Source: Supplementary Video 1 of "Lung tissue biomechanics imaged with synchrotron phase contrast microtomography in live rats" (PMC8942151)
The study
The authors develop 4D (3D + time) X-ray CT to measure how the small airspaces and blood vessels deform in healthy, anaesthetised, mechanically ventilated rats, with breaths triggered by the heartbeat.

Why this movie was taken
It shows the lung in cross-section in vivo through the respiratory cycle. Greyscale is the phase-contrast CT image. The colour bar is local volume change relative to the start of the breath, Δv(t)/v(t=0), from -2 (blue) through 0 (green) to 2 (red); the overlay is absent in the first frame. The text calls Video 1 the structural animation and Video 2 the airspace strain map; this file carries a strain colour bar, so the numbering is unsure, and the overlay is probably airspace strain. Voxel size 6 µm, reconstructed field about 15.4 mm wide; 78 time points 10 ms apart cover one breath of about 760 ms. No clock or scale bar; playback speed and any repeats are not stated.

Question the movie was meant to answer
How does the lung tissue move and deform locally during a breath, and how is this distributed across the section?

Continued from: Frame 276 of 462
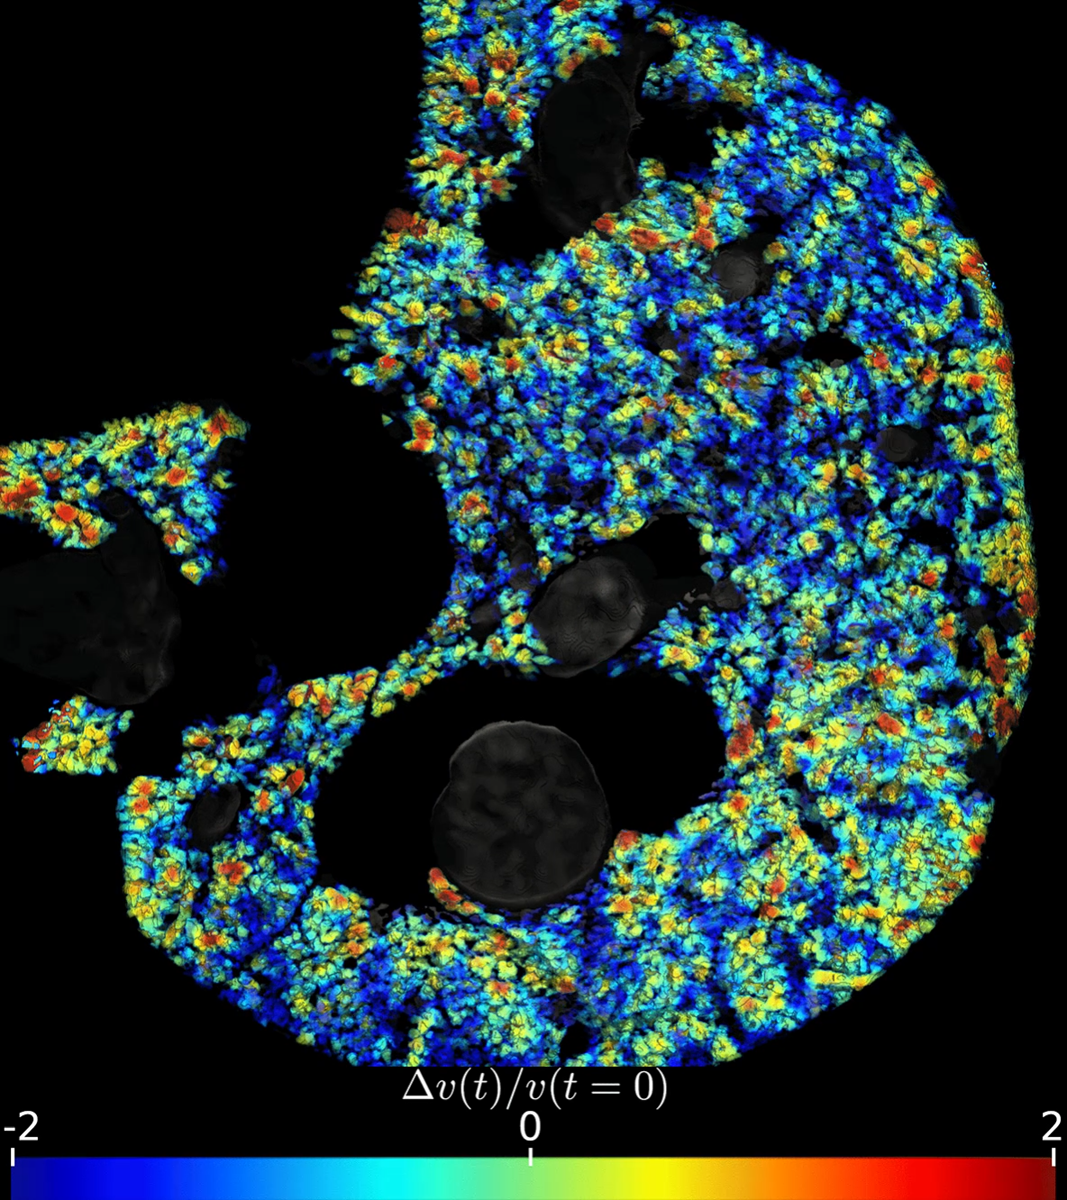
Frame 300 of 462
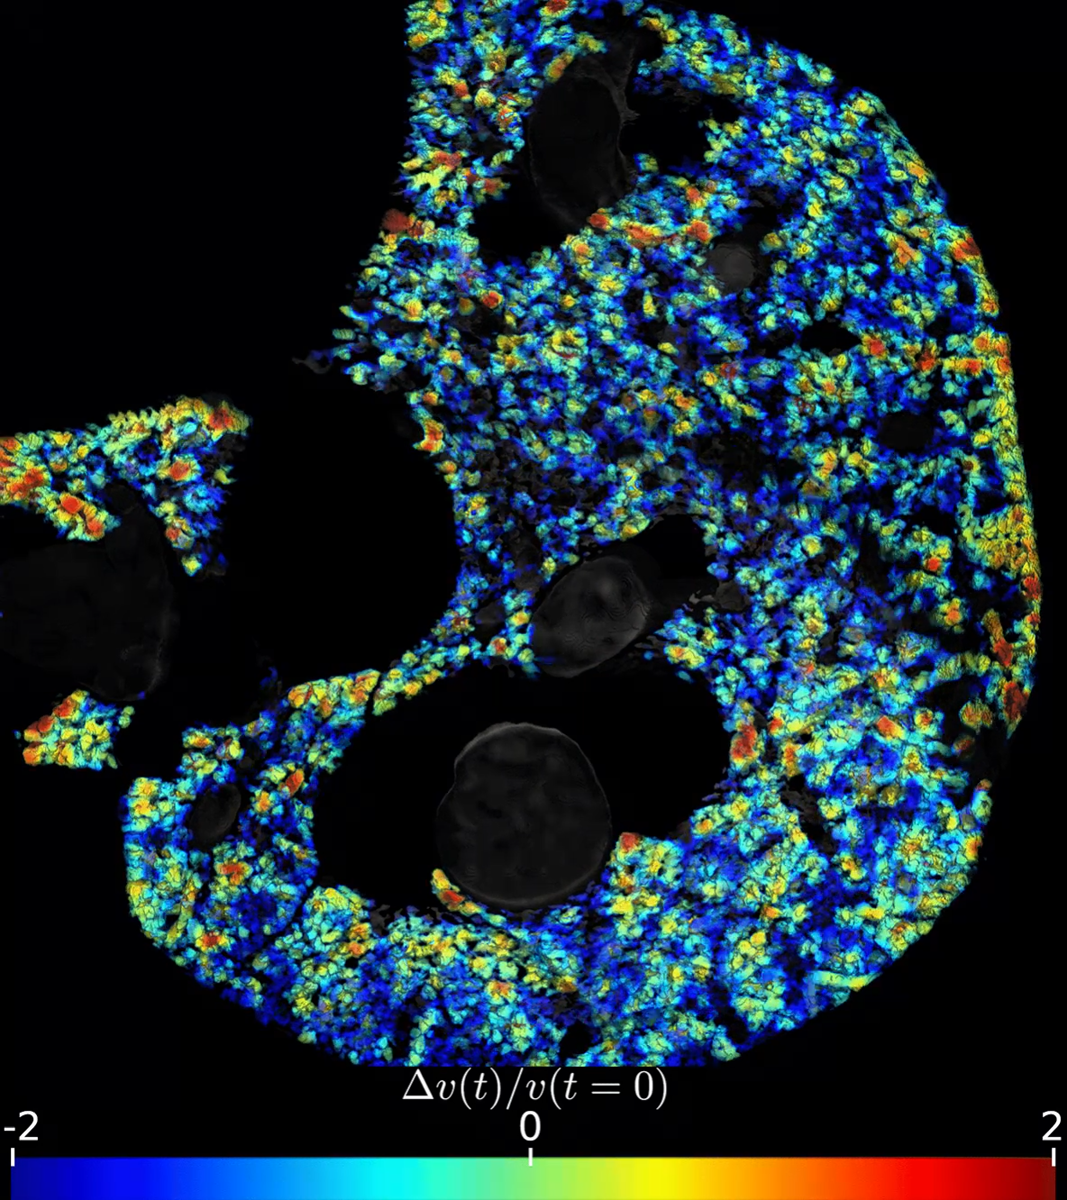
Exhalation continues and spreads. Over four more 10 ms steps, to roughly 500 ms, airspaces lose strain from the central mesh out toward the pleura and into the parenchyma on the outer side of the largest bronchus, which had held its expansion until now. The rib cage keeps falling in the matching greyscale scan, so recoil is emptying the lung.

Many low airspaces leave the map, opening apparent gaps around the small outer bronchus and behind the pleura. The greyscale scan shows intact alveolar mesh throughout, so these are not collapsed or missing lung; the airspaces there have probably fallen below the displayed range or moved out of the rendered plane.

The heart-side bronchi keep moving toward the heart and away from the nearly stationary largest bronchus, because the heart is still contracting, its profile now about 74% of its start. The parenchyma below that bronchus loses less strain than the centre, and a thin subpleural band stays strongly expanded beside emptied neighbours. Slower emptying or tethering near the pleura could explain that band, although boundary-tracking error could exaggerate it; a late fall would favour slow emptying.

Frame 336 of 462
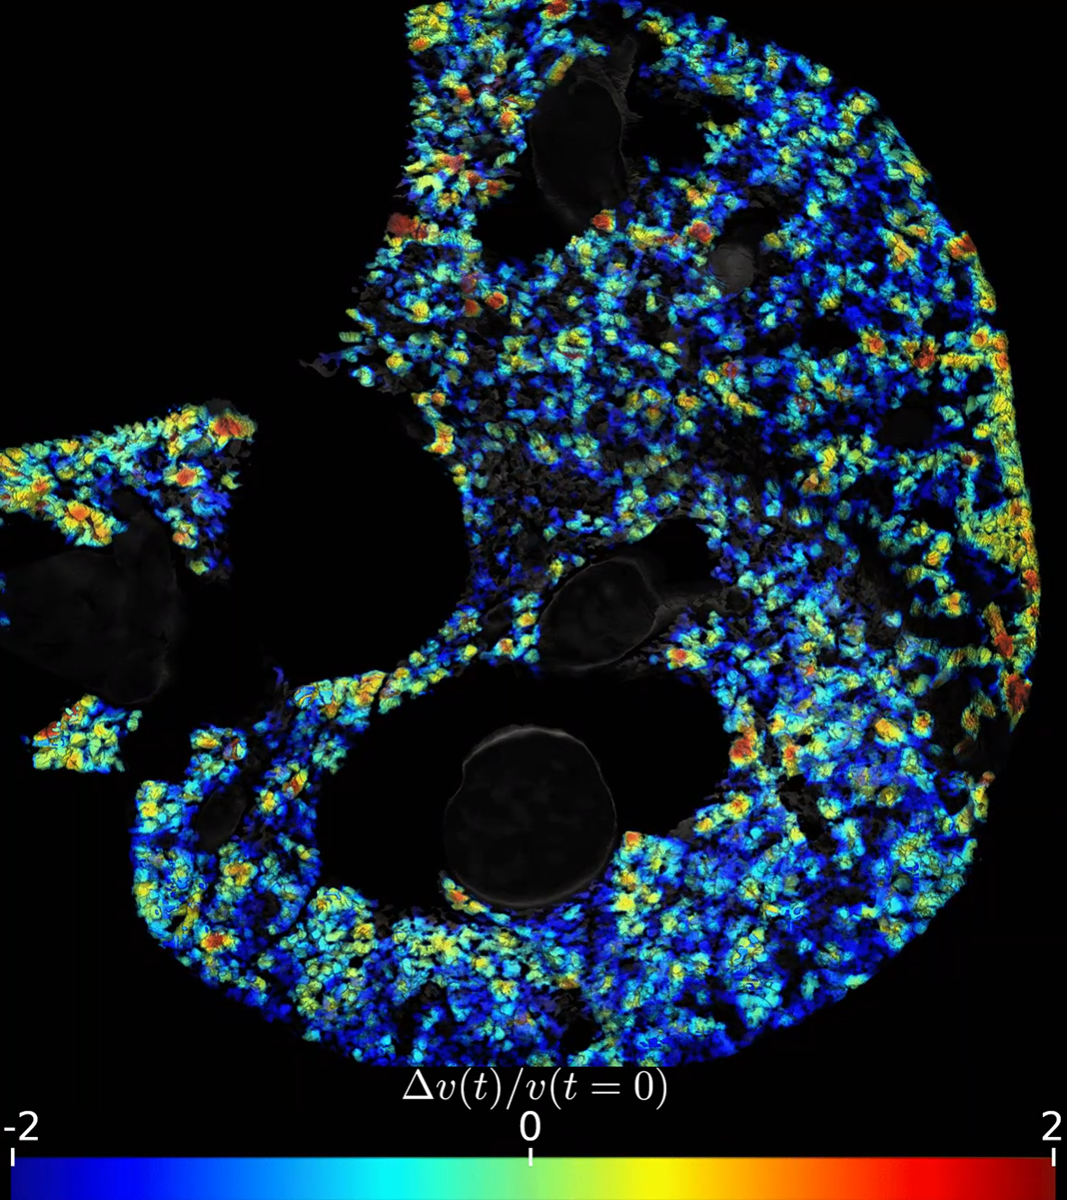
The lung keeps exhaling while the heart passes its smallest size. Over about six 10 ms steps, to roughly 560 ms, the inner margin of the lobe around the largest bronchus draws toward the nearly fixed pleural border, partly undoing the spread seen during inflation. In the matching greyscale scan the rib cage comes nearly back to its starting position, supporting true deflation independently of the strain values. The largest bronchus shifts slightly the same way and narrows by about 2% in area, back to its starting calibre, as recoil pulls less on its wall.

The heart-side bronchi almost stop drifting. The heart's profile reaches its minimum, about 70%, near 520 ms and begins to enlarge, so their pause marks the turn from contraction to filling. The first minimum came near 140 ms, about 380 ms before.

Strain loss reaches the slower regions, including the parenchyma below the largest bronchus and the separate lobe. In the central mesh, more airspaces leave the map but are still rendered as open, so they have probably shrunk below the displayed range rather than collapsed. The subpleural band eases only slightly, so tethering or boundary-tracking error becomes more plausible the longer it persists.

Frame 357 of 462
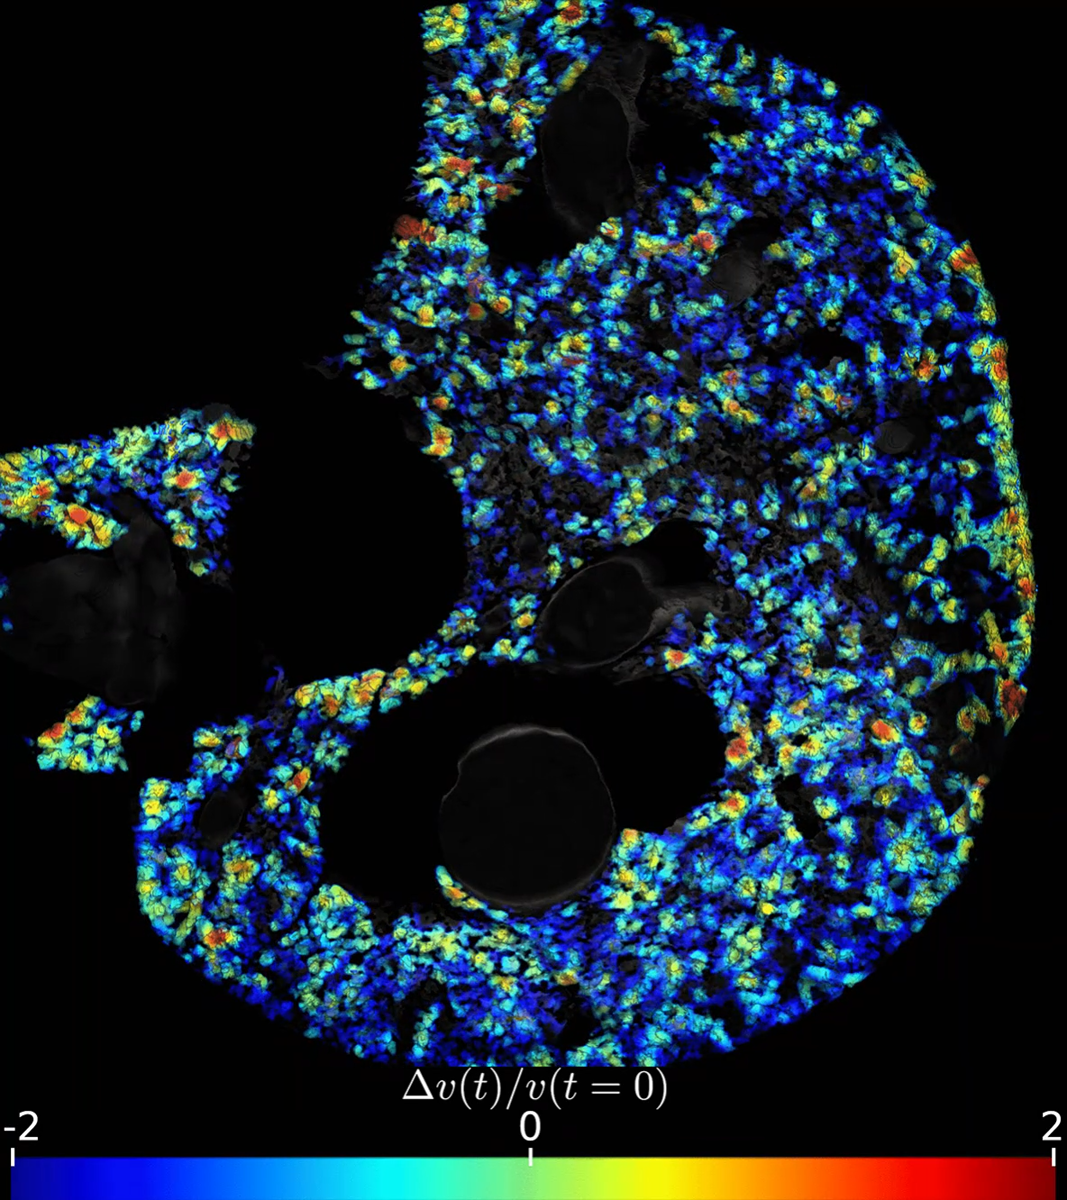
The lung's emptying slows, then the refilling heart pushes it. For about 30 ms its margins, bronchi and strain pattern change little. Then, in the step near 590 ms, the bronchi and inner margin of the heart-side lobe jump about 0.1 mm away from the heart, toward the fissure and the largest bronchus, while that bronchus and the separate lobe move much less. In the matching greyscale scan the heart's profile starts to enlarge faster in the same step, so this is the onset of rapid cardiac filling.

The same push came near 210 ms, about 380 ms before, when the lung was still being inflated. A motion that repeats at this interval in opposite phases of the breath belongs to the heart, and would mean about 160 beats per minute, so two beats per breath. That is slow: rats under ketamine-xylazine have been reported at about 255–276 per minute (PMC4244183).

Airspaces in the heart-side lobe lose strain and the subpleural band narrows in this step. This may be late emptying, but a small bronchus near the outer pleura becomes clearer and another changes shape, so through-plane sliding is also likely.

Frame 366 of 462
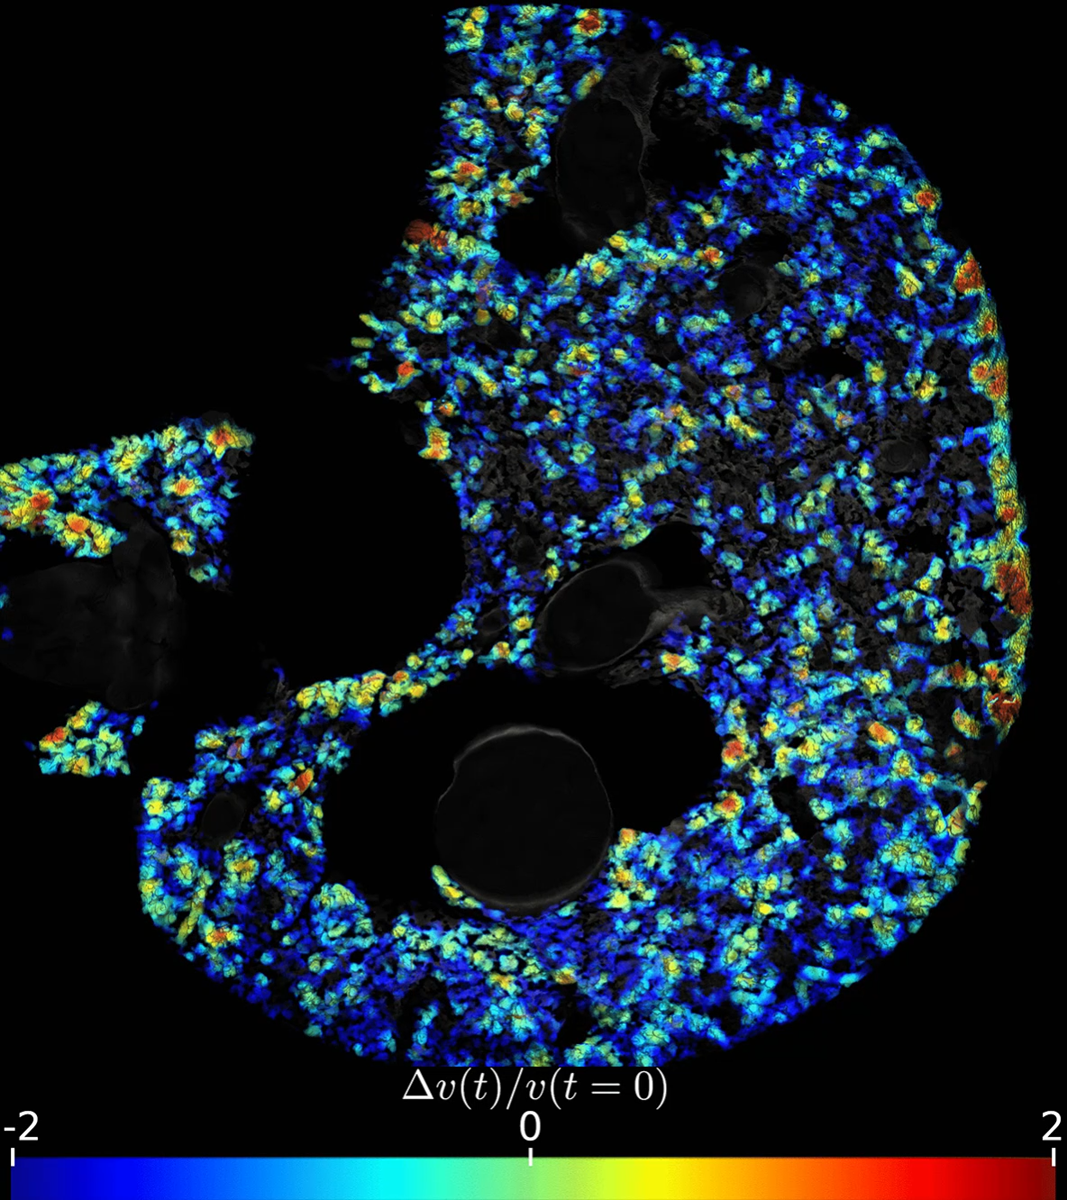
The heart is filling rapidly and drives the heart-side lobe before it, while the rest of the lung goes on emptying weakly. Over two 10 ms steps, to roughly 610 ms, the bronchi and inner margin of that lobe move about 0.25 mm away from the heart, and the separate lobe on its other side moves about 0.14 mm away as well. In the matching greyscale scan the heart's profile grows from about 81% to 89% of its start. The largest bronchus and the outer pleura barely move, so the fissure and the tissue along it take up the difference by shearing. The push does not spring back because the chambers stay filled.

More central airspaces leave the map, yet clusters beneath the outer pleura gain strain in the same sudden step. Slow emptying cannot explain a gain. The pattern beneath the pleura was also exchanged abruptly when the heart refilled earlier in the breath, so different tissue is probably sliding into the section, with boundary-tracking error a further possibility. Faint mesh that now fills a gap behind the pleura supports this and weakens my reading of such gaps as simply shrunken airspaces.

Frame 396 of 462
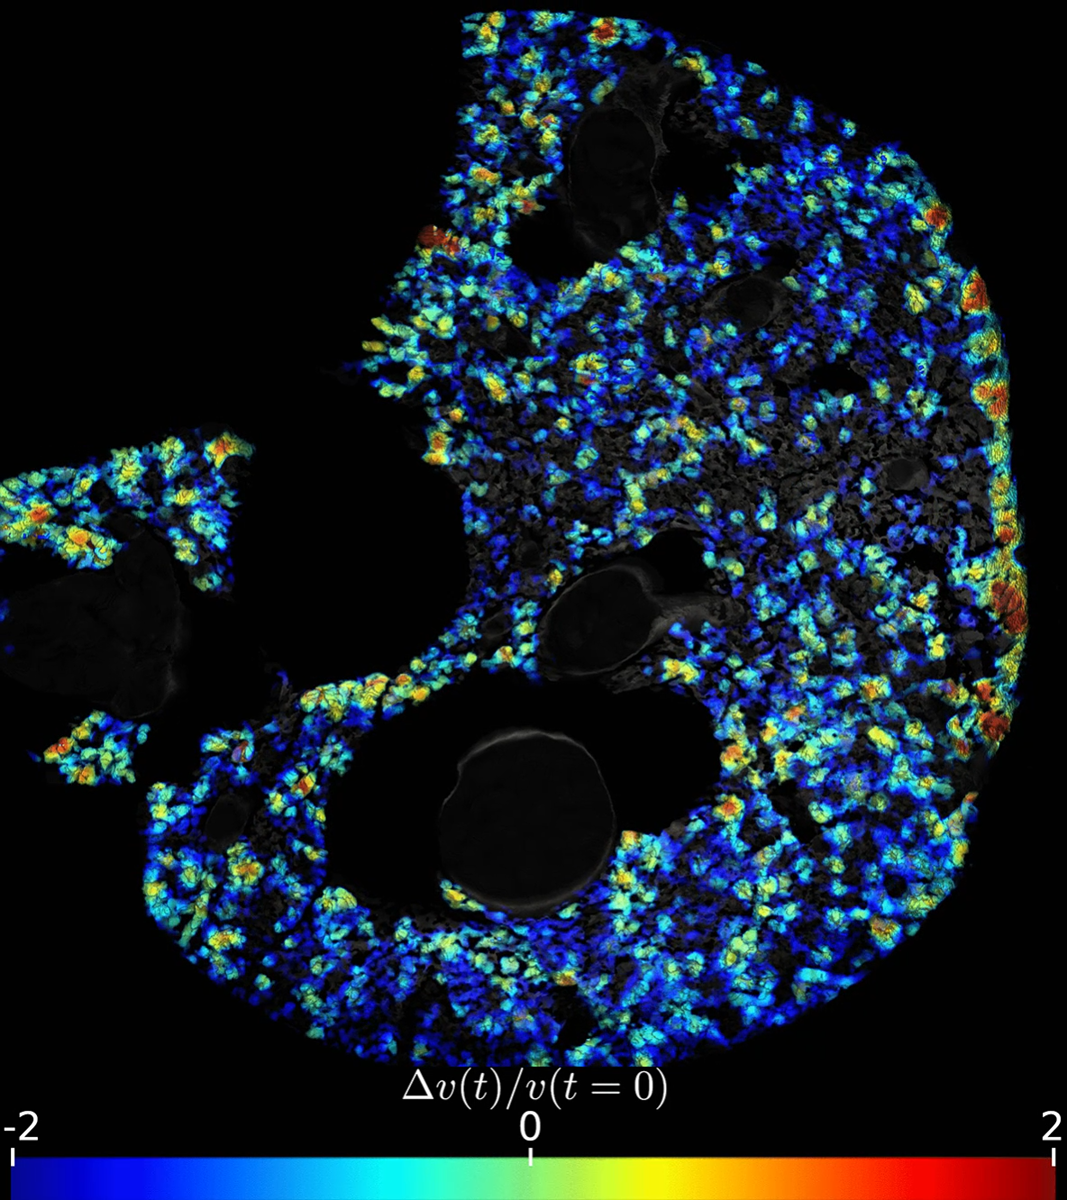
The lung is approaching the end of passive exhalation, and the heart is completing its filling. Over about five 10 ms steps, to roughly 660 ms, more central airspaces drop below the mapped range while remaining rendered as open. Surviving clusters there, and some in the separate lobe, also lose strain, but the whole-section average now falls only slightly.

The heart-side bronchi, inner margin and small outer bronchus move further away from the heart, mostly in the first 20–30 ms, then slow, and the separate lobe retreats from it too. In the matching greyscale scan the heart's profile rises from about 89% to 99% of its start with the same slowing, while the rib cage is already at rest. Late filling of the heart therefore explains this displacement better than recoil. The largest bronchus keeps nearly the same calibre and moves only slightly, so the parenchyma between is compressed along that line or slides along the fissure.

Subpleural clusters stay strongly expanded while gaps open between them. Such persistence fits slow emptying poorly; tethering or boundary-tracking error now seems likelier.

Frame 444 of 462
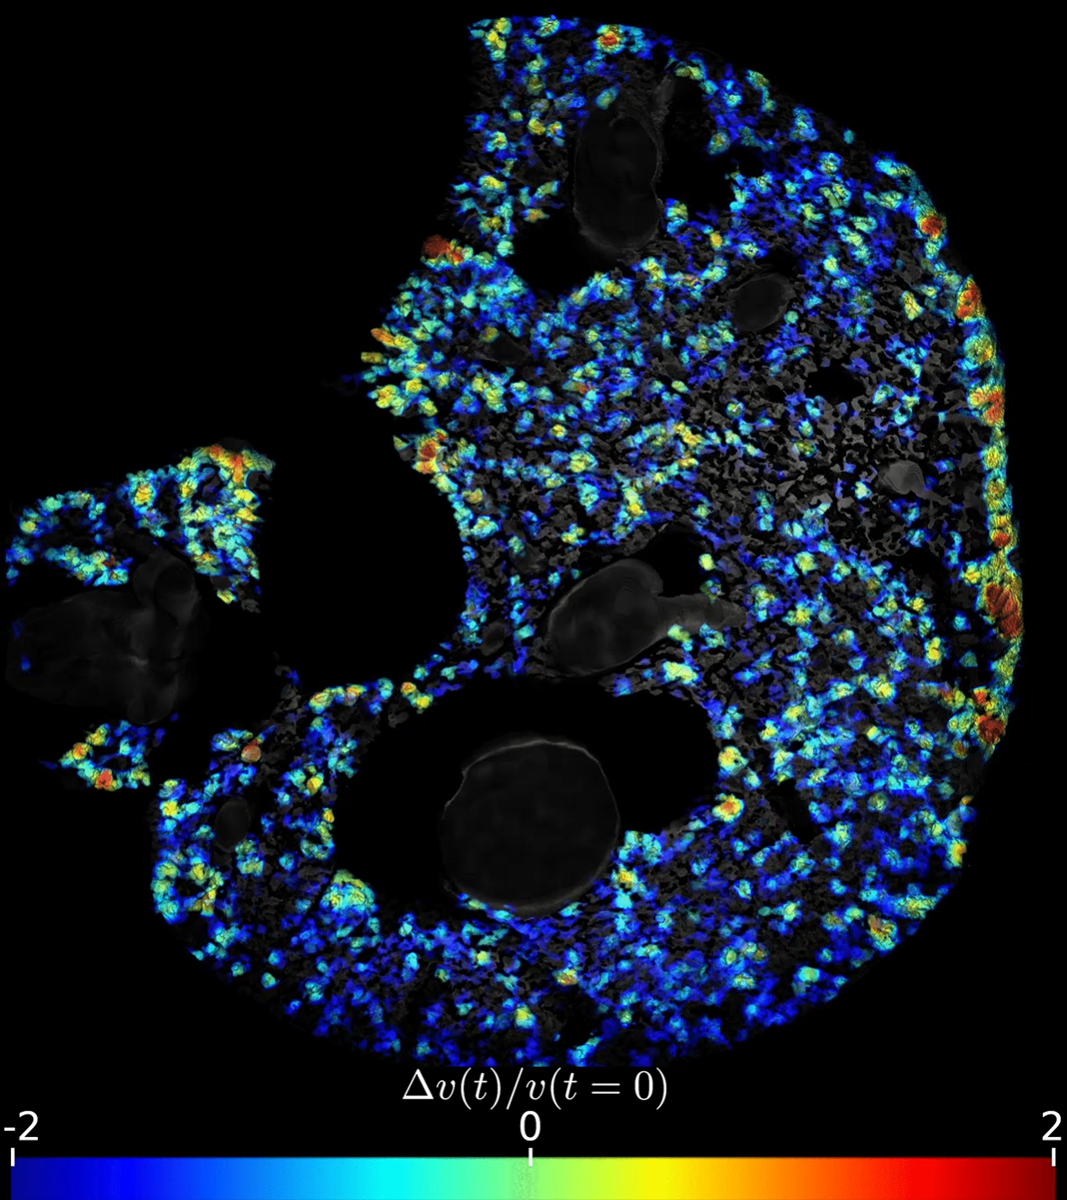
The lung is nearly still, then is nudged once more by the heart. For about 40–50 ms its margins and strain pattern barely change, and in the matching greyscale scan both heart and rib cage are at rest. From about 710 ms to 740 ms the separate lobe moves about 0.2 mm away from the heart, mostly in the last steps, toward the main lung. The same late push came near 330–370 ms, one beat interval of about 380 ms earlier. Both times the heart was already full, so atrial contraction topping up the ventricles is the likely cause.

In these steps more airspaces leave the map around the small outer bronchus and in the bridge beside the largest bronchus, and the lower lobe tip draws slightly inward. Because the rib cage is not moving, this is probably less a burst of emptying than tissue returning through the plane; a new rounded profile beside the separate lobe, and the side branch of the airway beside the largest bronchus growing clearer, point the same way.

Subpleural clusters remain strongly positive almost at the breath's end, making slow emptying unlikely and tracking error likelier. Near the lower lobe tip a smooth airway profile also takes a positive value, so the map may not exclude every airway.

